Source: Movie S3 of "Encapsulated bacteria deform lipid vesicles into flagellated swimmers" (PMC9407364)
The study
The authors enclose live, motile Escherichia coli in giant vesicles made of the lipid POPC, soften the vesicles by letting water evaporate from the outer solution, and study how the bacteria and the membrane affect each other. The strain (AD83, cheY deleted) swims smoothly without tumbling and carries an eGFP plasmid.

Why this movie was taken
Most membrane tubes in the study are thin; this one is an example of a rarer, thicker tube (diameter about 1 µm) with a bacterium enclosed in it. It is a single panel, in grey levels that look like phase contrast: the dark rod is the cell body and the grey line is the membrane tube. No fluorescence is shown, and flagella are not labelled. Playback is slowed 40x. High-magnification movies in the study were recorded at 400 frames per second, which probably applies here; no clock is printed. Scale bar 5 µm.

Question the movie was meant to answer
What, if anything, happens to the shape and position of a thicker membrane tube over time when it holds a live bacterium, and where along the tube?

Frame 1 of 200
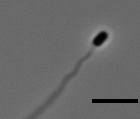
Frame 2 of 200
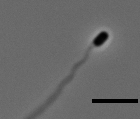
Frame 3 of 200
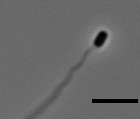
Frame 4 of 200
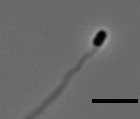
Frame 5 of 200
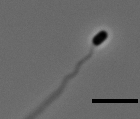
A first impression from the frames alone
The body's tilt is not locked to the tube's phase, pointing to two rotations in one swimmer. Seen: the same body tilt occurs with opposite bends at the tube base. The steep body of frames 29 and 154 meets a base running off at a shallow angle, while the equally steep body of frames 38 and 46 meets a base aligned more nearly with it. A strongly tilted body likewise meets a steep base in frames 40 and 171 and a shallower one in frame 114. If the body were simply wagged by the bundle, one tilt should go with one tube phase. The notes also find a second wobble near 48 per second besides the wave near 89. Inference: the body rolls at its own rate, or a second flagellum or loose bundle pushes it independently. A body roll of 48 per second would be fast for E. coli. A tight, fluid membrane sleeve that turns with the body might matter, but this is a guess. Caution: a 4.5-frame cycle sampled at whole frames nearly repeats every 9 frames, and at 400 frames per second the fourth harmonic of an 88 per second wave would alias to about 48 per second. The second rate could therefore be partly a sampling effect.

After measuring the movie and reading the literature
Bacterium in membrane tube wobbles at two rates
In two of the three bacteria that could be timed inside membrane tubes, the cell body wobbles at two separate rates, about 82-90 and 47-49 times a second; the slower one is probably the body rolling against its flagella, though that opposite direction could be tested clearly in only one cell.

An E. coli cell swimming in a membrane tube turns its flagellar bundle one way and, to balance torque, should roll its body the other way. The source paper times only the tube or bundle, 50-120 Hz.

What cannot be tested here comes first. Nothing marks the cell surface, the camera ran at about 400 fps, and no high-speed movie shows the strain swimming free. Body roll is therefore inferred, and any effect of the membrane on it is untested.

What is seen: over 200 frames the tilt of the body carries two tones, 89.9 Hz, shared with the wave on the tube, and 48.7 Hz. Tube-base phase explains 67% of the tilt, and adding the slow phase gives 91%. So tilt is not locked to the tube, although the reader's frames do not show opposite bends and one pairing fails. The sampling worry is settled: a fourth-harmonic alias would climb from about 26 to 72 Hz as the wave slows, but the slow tone stays near 46-51 Hz in most windows.

Of three cells filmed fast enough, two show the second tone: this one and the front cell of Movie S2, 82.2 and 47.4 Hz. The rear cell of S2 does not.

What turns at 48 Hz? Near the body, the slow motion of the tube keeps almost the same phase over 24 pixels while the fast wave passes through about a full turn, as if the rolling body levers the tube base. Farther back the slow phase does shift, so the lever picture holds only near the cell. In this cell the apparent body length fits two opposite rotations (R2 0.64) and not two in the same sense (0.08), and simulated rods confirm that the test tells the two apart. In the S2 front cell the same test is inconclusive: the simple fits do not discriminate, and the cross term has the expected sign but misses its 99% null. Opposite rotation is thus shown clearly in one of two cells.

That swimming E. coli counter-roll and wobble is known. What is left as new is reading both rates inside a lipid tube, and a roll of 0.52-0.61 of the bundle rate against a quoted 23 and 131 Hz for free cells. A heavily loaded tail under a fluid membrane cap would explain this; so might a short body, since a spheroidal model cell without a membrane gives 38 and 75 Hz. The two rates also fail to fall together, which constant drag does not predict. I rate it a new case of a known behaviour, absent from the source passages and figures I opened.

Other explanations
A. Alias of the 4th harmonic: rejected by tracking and amplitude. <0.01.
B. Second flagellum or loose bundle at 48 Hz: FOR, independent forcing, and the slow phase does shift beyond 30 px. AGAINST, no helical travel near the body; a same-handed filament would turn in the bundle's sense, but the S3 length test says opposite; two cells share nearly the same pair of rates. 0.08.
C. Planar elastic wag or subharmonic: FOR, S2 front sense test does not exclude it. AGAINST, no strong locking, ratio drifts 0.52 -> 0.60, planar wag gives the wrong cross-term sign for S3. 0.07.
D. Tracking or sampling artefact: one duplicated frame; 7 deg is far above 0.4-0.6 deg synthetic leakage; two imaging modes agree. 0.01.
E. True 351 Hz tone folded to 49 Hz: not excludable at 400 fps but physically implausible. 0.01.

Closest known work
Nearest opened: PMC12173490, simulated E. coli, quoting measured 23+/-8 Hz body and 131+/-31 Hz bundle for free cells (Darnton 2007, PMC1855780, tried but not in the open collection). Same: counter-rolling body plus wobble. Differs: no membrane; ratio about 0.18 against 0.52-0.61 here; its spheroidal-body model gives 38/75 Hz, so a ratio near 0.5 can arise without a membrane.
PMC6126814 (opened): body counter-rotation and bundle-driven wobble stated as known.
PMC3917375 (opened): body roll about 10 Hz in a trapped cell.
PMC13086583 (opened): body/flagella torque dipole in channels.
PMC11539103 (opened): motor model, 0.80 pN um stall.
PMC9407364: source, opened.
Left as new: the two rates read from two cells inside lipid tubes, and the high ratio. Searches found no report of it; they cover openly licensed papers only.

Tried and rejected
- 4th-harmonic alias: rejected by windowed tracking.
- Fixed ratio of body to bundle rate: not seen.
- Circular-shift surrogate for the sense test: weak; observed -0.749, 1st percentile -0.703, most extreme -0.771. Synthetic-rod control used in addition.
- Sense test in S2 front: simple fits do not discriminate; S2 rear: undetermined, including its 9.6 Hz motion.
- S4: undersampled as decoded; lines near 5.5 and 47.3 Hz of ambiguous alias, not counted.
- First tube script failed on syntax; no result used.

